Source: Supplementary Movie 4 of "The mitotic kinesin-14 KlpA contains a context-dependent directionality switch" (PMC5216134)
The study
The authors purify KlpA, a mitotic kinesin-14 from the fungus Aspergillus nidulans, from bacteria and use TIRF microscopy to test how it behaves on microtubules in several in vitro assays. There are no cells in the movie.

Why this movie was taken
It is the single-molecule motility assay with full-length GFP-tagged KlpA, at low protein input (0.2 nM or less) so that individual molecules can be distinguished, with 1 mM ATP. Microtubules (red, HiLyte 647) are fixed to the coverslip and polarity-marked: bright plus end, dim minus end. GFP-KlpA is green. Top: microtubule channel; middle: GFP-KlpA channel; bottom: overlay. The white arrowhead marks the plus end of the microtubule used for a kymograph in the paper. Methods give 1 frame per second, 200 ms exposure; the file has about 299 distinct frames, so roughly 2 s between distinct images. The printed clock runs 00:00 to 10:00 min:sec. Scale bar 5 µm.

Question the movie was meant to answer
How do individual GFP-KlpA molecules behave on single microtubules, and do they show any directional preference?

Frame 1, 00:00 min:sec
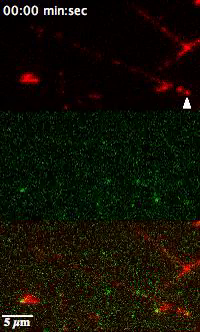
The system is a two-part reconstitution: purified GFP-KlpA and microtubules fixed to glass, with 1 mM ATP as fuel. KlpA is a kinesin-14, a family whose members typically form dimers with C-terminal motor heads that hydrolyse ATP and an N-terminal tail that can bind a second microtubule. In fungal spindles, these motors crosslink and slide microtubules, countering kinesin-5. Other kinesin-14s such as Ncd step toward the minus end, and single Ncd dimers are thought to let go after about one stroke [PMC3499263]. The assay asks whether one KlpA molecule can stay on one track through many steps, and in which direction it goes.

The polarity label provides the reference: the chosen microtubule's dim lattice runs obliquely from its brighter plus-end region at the arrowhead, so its minus end lies far up the faint stretch. At 0.2 nM or less, KlpA is sparse, appearing as a few faint spots. One is already at the marked plus end, and two lie on the same lattice about 7 and 9 µm behind it, so some motors are probably bound to this track. Others sit beside the bright segment, on the edge of a short, bright microtubule piece, and in the open, where glass attachment is likely. A single frame cannot separate walking, diffusing and static molecules, so directionality is still open.

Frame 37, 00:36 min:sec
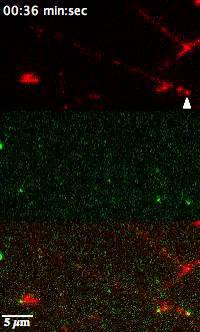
KlpA walks to the plus end on the marked microtubule, opposite to the direction expected of a kinesin-14. The two motors first seen 7 and 9 µm behind the tip both advance from the start, the leading one reaching about 3.5 µm by 13 s and the other about 3.3 µm by 18 s, at roughly 0.3 µm/s. Such steady one-way progress by two motors is what processive walking would give; unbiased diffusion would rarely do it.

GFP signal at the tip is clear until about 10 s, nearly lost at 13–18 s, and back by 21–24 s. Faint signal bridges the gap between the bright segment and the tip at 16–20 s, so the leading motor probably supplied this refill. The second stalls where the track meets the bright segment, then appears to turn onto that segment, whose far end brightens around 25 s. Walkers can therefore probably change tracks there, and the spot beside the segment need not be glass-stuck.

A motor also moves down the arm descending from the microtubule crossing and reaches the arm's end by 8 s. At 30 s a new motor appears on the marked lattice 22 µm behind the tip and begins to approach it. The open-field motor does not move and is probably glass-bound. A much brighter particle newly seen at the field edge may contain several KlpA molecules.

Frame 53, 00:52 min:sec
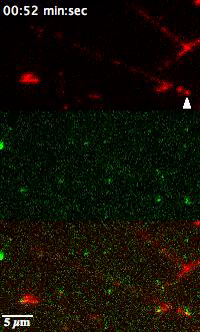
KlpA keeps the marked plus end occupied while another motor approaches along the lattice from far behind. The tip signal never disappears from 36 to 52 s, although it flickers, dimming around 49 s. ATP has not caused rapid, lasting release from this end, but one long-bound motor and quick exchange between motors would look alike.

The approaching motor lies about 19 µm behind the tip at 36–37 s, 17 µm at 42 s and 15 µm at 51 s. It dims at 43–50 s, so its identity across that gap is inferred from the position and pace. At about 0.3 µm/s, this is a continued plus-end-directed run rather than diffusion around one place. A fainter motor may also move from 8 to about 5 µm behind the tip between 37 and 49 s, but it is close to the noise.

Near the lower end of the descending arm a motor appears at about 50 s and is moving toward that end. The open-field spot has not moved, which supports glass attachment. The KlpA beside the bright segment and on the short microtubule piece holds position.

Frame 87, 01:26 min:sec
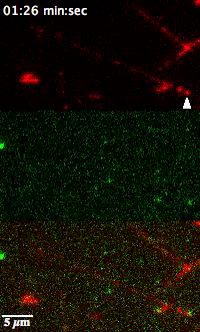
KlpA continues a long plus-end-directed run on the marked microtubule. The motor that was 15 µm behind the tip reaches about 10 µm by 69 s, 9 µm by 75 s and close to 4 µm by 86 s, moving at about 0.3 µm/s with brief dim spells. Its many ordered positions make separate landings unlikely and show that one KlpA particle can stay on its track for well over ten micrometres.

The tip stays occupied, brightest around 75–77 s, with signal drawn out back along the microtubule around 67–75 s. Two or more motors probably share the end there, before the approaching walker has arrived.

On the upper microtubule another KlpA signal appears at about 69 s and moves steadily toward the bright crossing, covering some 4 µm by 86 s. This track carries no arrowhead, so the run shows processivity more securely than polarity. On the descending arm, the motor seen at 50 s reaches the lower end by 57 s and stays, so that end is a place where a walker stops and is held.

KlpA on the short microtubule piece is largely lost at about 66 s, so it unbound or bleached. The motor in the open remains fixed.

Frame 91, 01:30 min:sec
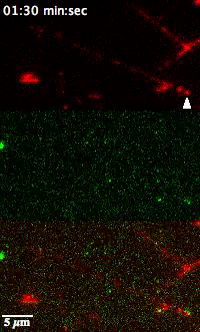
KlpA is holding the marked plus end while the long-distance walker closes on it. That motor is about 4 µm behind the tip at 86 s and a little under 3 µm behind by 90 s, although it is faint for several of these seconds as it passes the bright segment. The tip signal dims at 89–90 s and briefly looks like two patches about half a micron apart, which would fit two or more motors sharing the end, though noise could also split a dim spot. The walker has not yet joined them.

On the upper microtubule the bright moving signal begins to separate into two at about 88–90 s, roughly 7 µm short of the crossing. Two motors or small clusters that travelled almost together are therefore probably starting to move at different speeds, a sign that each steps independently.

One KlpA spot remains at the lower end of the descending arm. The other, about 1.5 µm away, lies off the visible microtubule and is more likely glass-bound, so the pair should not be read as one walking motor. The open-field motor is also fixed.

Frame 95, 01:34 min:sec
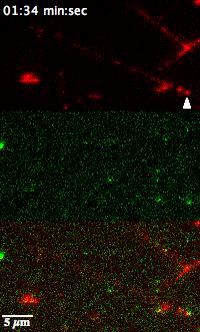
KlpA completes a plus-end-directed run on the marked microtubule. The walker followed from 22 µm away lies about 2.7 µm behind the tip at 90–91 s, 2.4 µm at 92 s and 1.7 µm at 93 s, and by 94 s it is a faint extension of the tip signal. Its whole approach took just over a minute at about 0.3 µm/s. The motors already at the tip do not move away, so the newcomer is joining an occupied end. This supplies a direct route for plus-end loading: walking in along the lattice rather than only landing at the tip.

On the upper microtubule the two motors are now moving apart. The leading one advances by nearly 2 µm toward the crossing from 90 to 94 s, while the trailing one hardly moves. Such pauses beside active runs suggest that stepping is intermittent, although two nearby motors could also hinder one another. This track carries no arrowhead, so it does not by itself establish polarity.

The motor at the lower end of the descending arm stays put, as do the off-track spot beside it and the one in the open. GFP signal returns on the short microtubule piece, now toward its opposite end from where KlpA was lost.

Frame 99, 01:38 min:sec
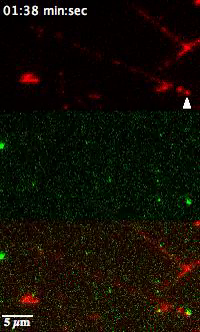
KlpA accumulates further at the marked plus end because the long-distance walker has joined it. The tip signal extends back along the microtubule by up to about a micron at 95–96 s, then becomes compact and, by 97–98 s, roughly twice as bright as during most of 89–92 s. A trailing motor that closes the last gap and stays would do this, and its approach was followed up to the tip. More than one motor therefore occupies this end, although brightness alone does not count them.

On the upper microtubule both motors continue toward the crossing. The leading one is about 3 µm from it by 98 s, while the trailing one, which had paused, is moving again about 2–3 µm behind. The repeated order of their positions makes separate brief encounters a poor explanation.

KlpA signal persists near one end of the short microtubule piece from 92 to 98 s, so binding there has resumed at a different site. The spots at the end of the descending arm, off that arm and in the open flicker without travelling, as does the one beside the bright segment.

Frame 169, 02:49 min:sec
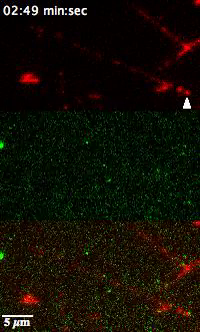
KlpA occupancy at the marked plus end declines overall, as expected if motors leave or bleach faster than new ones arrive. The tip is strong at 1:38–1:55, dips near 2:08, recovers around 2:20–2:28 and is faint but still present at 2:38–2:49. The open-field motor stays visible, so a general loss of focus is unlikely, but bleaching of individual GFPs cannot be excluded.

New walkers are meanwhile on their way. One first seen at 2:37, about 18 µm behind the tip, has advanced to 15 µm by 2:49; another moves from 4.4 µm at 2:43 to about 3 µm. Both head for the plus end at around 0.3 µm/s.

On the upper microtubule the two motors followed earlier reach the crossing by about 1:57. Signal at the crossing then brightens strongly until 2:11 and persists more weakly to about 2:46, so KlpA is held there, either because this track ends or because the other microtubule blocks it. The spot at the lower end of the descending arm vanishes abruptly near 2:31, consistent with release or bleaching, and by 2:49 another motor is moving down that arm. The off-arm spot beside it remains, as expected for glass attachment. KlpA beside the bright segment is lost by about 2:45.

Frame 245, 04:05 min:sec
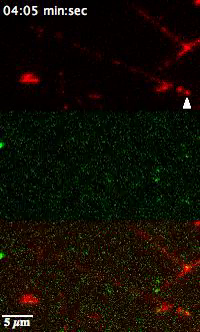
KlpA refills the marked plus end by walking there. The motor 3 µm back at 2:49 reaches the tip at about 2:55, exactly when tip signal rises from faint to strong, so this end turns over its motors rather than simply losing its initial set.

The second walker continues from 15 µm at 2:49 to about 11 µm at 3:02 and 4 µm at 3:21, again at about 0.3 µm/s. It then pauses for several seconds where the track meets the bright segment. Signal next appears along that segment toward its far end, so the motor probably switched microtubules, although the tip also becomes extended at 3:30–3:40, in places as two patches about a micron apart, and a branch of traffic to the tip cannot be excluded. The tip dims by 3:57 and is briefly empty around 4:08, when its motors have detached or bleached.

Other tracks carry runs too. On the upper microtubule one motor travels from about 2:56 to the crossing by 3:25, and signal then passes from the crossing down the descending arm, reaching its lower end at about 3:46, as if a motor could pass the junction. An earlier run reaches the same end at about 3:27, and that end then brightens and holds its motors. These arrivals argue against a merely sticky site there. The spot 1.5 µm away, off the arm, and the one in the open stay fixed.

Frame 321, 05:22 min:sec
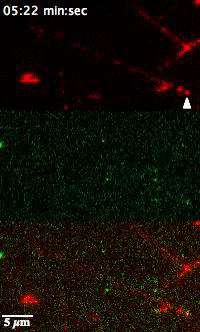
KlpA returns to the marked plus end within seconds of its brief emptying and holds it for the rest of this interval, so retention there is long even though individual motors may exchange. The tip is visible again at about 4:12, strongest around 4:32–4:48, and weaker but still occupied at 5:22. I cannot see which motor produced the 4:12 refill, so direct landing remains possible in that case.

Further walkers use the lattice. One comes into view about 19 µm behind the tip near 4:48, reaches 12 µm by 5:05, pauses for several seconds, then runs on to about 4 µm by 5:22, close to where the track meets the bright segment. A second moves from nearly 8 to 5.4 µm behind the tip between 5:01 and 5:09 and is then lost, through release, bleaching or dimming. Pauses interrupt these runs without turning them into sustained minus-end travel.

KlpA beside the bright segment, already present at 4:05, fades by about 4:55. GFP signal also weakens and flickers at the lower end of the descending arm. The motor in the open remains in place. The edge particle dims in place, consistent with gradual bleaching of a multi-GFP cluster.

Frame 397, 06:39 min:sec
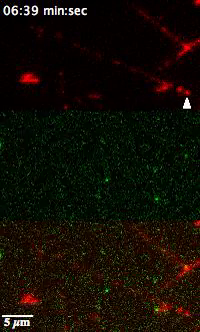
KlpA empties from the marked plus end at about 5:43 and does not return by 6:39, so its stay there is reversible and refilling is irregular at this low motor concentration. Other KlpA spots stay clear, so defocus is unlikely; the last tip motor detached or bleached. No walker is seen heading for the tip on the marked lattice once the one from the last interval has gone, which explains the lack of refilling.

That walker probably left the track instead. It is at the junction with the bright segment at 5:23–5:28, and signal then moves along the segment to its far end, which brightens at 5:30–5:33 and stays bright to 6:39. Motors can therefore be diverted to a second microtubule and held at its end; a blocked or glass-stuck motor is a less likely explanation for this spot.

On the upper microtubule a motor first seen near 5:54 runs toward the crossing, pauses around 6:13–6:18 and arrives at about 6:38. The signal newly present at the crossing at 6:39 is therefore an arrival by walking, not a fresh landing. The end of the descending arm is nearly empty of KlpA, while the nearby off-arm spot and the open-field spot remain. The edge particle dims further, as expected from bleaching.

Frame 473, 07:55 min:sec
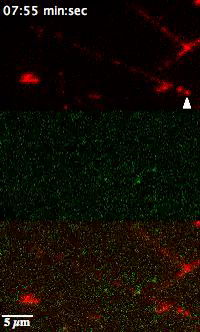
A KlpA motor, probably a single one, walks a very long way toward the plus end. It comes into view on the marked lattice about 26 µm behind the tip at 6:48 and can be followed through 22 µm at 7:16, 17 µm at 7:30 and 11–12 µm at 7:43 to about 8 µm at 7:55. This is roughly 18 µm at 0.27 µm/s on average, with short pauses, one near 7:16. The nearly continuous track makes separate landings or unbiased diffusion very unlikely.

A second, slower motor precedes it, moving from 17 µm at 6:53 to about 8 µm behind the tip by 7:42 and then fading, at about 0.17 µm/s. Both go toward the plus end, so direction is shared even though speed varies between molecules.

The tip stays empty, so no queue lies ahead and neither motor has yet arrived.

KlpA remains at the microtubule crossing after the arrival there, fading by about 7:45, so this site can hold it for around a minute. KlpA beside the bright segment weakens and flickers without travelling. The open-field motor is still in place, as expected for a glass-bound molecule.

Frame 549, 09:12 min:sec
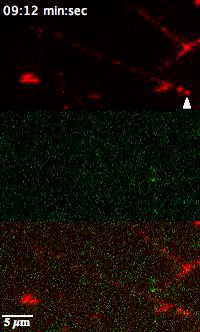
KlpA completes the long run and reaches the marked plus end. The walker moves from about 8 µm behind the tip at 7:55 to 2.5 µm at 8:09 and merges with the tip at about 8:12, having crossed some 26 µm in 85 s, or 0.31 µm/s. Weak tip signal follows the arrival and is lost by about 8:25, so this motor probably stayed roughly ten seconds before releasing or bleaching.

The tip is clearly occupied again from about 8:29. A further motor moves from 10 to 8 µm behind the tip between 8:05 and 8:13, and faint signal lingers near the bright segment at 8:15–8:25. Either could have supplied the refill, but I cannot follow one into the tip; a direct landing is also possible. Thereafter the tip flickers, dim near 8:47, clear near 8:50, and faint at 9:12.

KlpA returns beside the bright segment from about 8:12, as would fit another motor diverted at the junction. KlpA is again present, though variable, at the lower end of the descending arm. The open-field spot disappears abruptly at about 8:51 and does not return by 9:12, the single step expected when one GFP bleaches or a stuck molecule detaches. The attached molecules have together shifted by about half a micron, so this small drift is not motor movement.

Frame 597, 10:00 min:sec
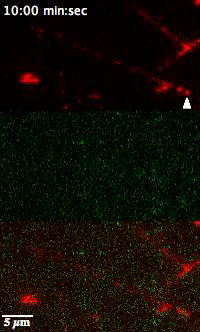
KlpA at the marked plus end strengthens again and then declines without emptying completely. GFP signal is faint at 9:12, clear by 9:20, persistent through about 9:54 and strongest around 9:52, before falling to a weak remnant by 10:00. The tip motors probably detached, bleached or blinked. Half a minute or more at the end with 1 mM ATP fits slow release, though exchange between motors would look the same. I see no walker on the marked lattice in this interval, so the route of this gain is unknown.

KlpA at the lower end of the descending arm flickers without travelling, and the KlpA beside the bright segment fades close to the noise. The open-field spot is no longer present, but other spots remain visible, so the final dimming at the tip is not simply a loss of focus.

Over the movie, repeated long runs on the polarity-marked track show that KlpA walks processively toward the plus end, unusual for a kinesin-14. In other work, KlpA lacking its N-terminal tail mostly diffuses on single microtubules, which suggests that the tail holds the motor to its own track [PMC11055046]. Nothing in this movie tests that.

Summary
KlpA is a kinesin-14 motor that uses ATP to move on microtubules. Here a few GFP-KlpA molecules at a time bind fixed, polarity-marked tracks and walk along the marked one toward its plus end. Two motors already approach in the first 18 s. Others run from 22 µm away at 0:30 to the tip at about 1:35, from 4 µm to the tip at 2:43–2:55, from 18 to 4 µm behind it at 2:37–3:24, from 19 to 4 µm at 4:48–5:22, and over some 26 µm from 6:48 to 8:12. Speeds are mostly 0.3–0.4 µm/s within runs, with pauses; one slower motor moves at about 0.17 µm/s.

The plus end is occupied for most of the first 5:43, with brief gaps, most strongly around 1:35–1:55. It is then empty until the walker arrives at 8:12, is briefly lost, and is occupied again from 8:29, with only a weak remnant at 10:00. KlpA also runs along the upper microtubule to the crossing (1:09–1:57, 2:56–3:25, 5:54–6:38) and down the descending arm to its lower end. The open-field spot and the one just off the arm do not move; the former is lost in one step at 8:51.

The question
The movie answers both parts. Individual GFP-KlpA particles move processively on single microtubules, some for more than 20 µm, and on the marked track the direction is toward the plus end. I saw no sustained minus-end run there, only pauses and small backward shifts. Two arrivals, at about 1:35 and 2:55, coincide with brightening at the tip, and that at 8:12 brings signal to an empty tip, so walking is one route of plus-end loading. Direct landing at the tip may contribute, because some refills (4:12, 8:29) have no visible approach. Spots near the noise do not prove single molecules, dim spells interrupt several tracks, and the upper track and arm carry no arrowhead. In a companion movie, KlpA without its tail mainly diffuses in place and sometimes runs toward the minus end, so a plus-end bias is not simply built into the assay.

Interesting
KlpA stays at the plus end with ATP present, with extended or double signal as at 3:30–3:40. Motors may release slowly at the track's end and queue behind one another. I am confident of the retention, less so of the queue. Dwell times corrected for bleaching, with two-colour KlpA, would separate one long stay from exchange.

The long runs fit a motor that holds its track between steps. Other work suggests that the N-terminal tail binds the same microtubule as the heads [PMC11055046]. Confidence is high for the runs and low for the mechanism from this movie alone. Tail-deleted KlpA compared for run length and direction on the same tracks, with bleaching steps counted to check for single dimers, would test it.

Some walkers stop where the marked track meets the bright segment and then appear at that segment's far end (about 0:25, 3:25, 5:30). They probably switch microtubules. KlpA is likewise held at the crossing and at the arm's lower end after walking there, so these are not merely sticky spots. The arrivals are fairly clear; whether the motors stop at track ends or at obstacles is not. Polarity-marking each track more clearly would tell.

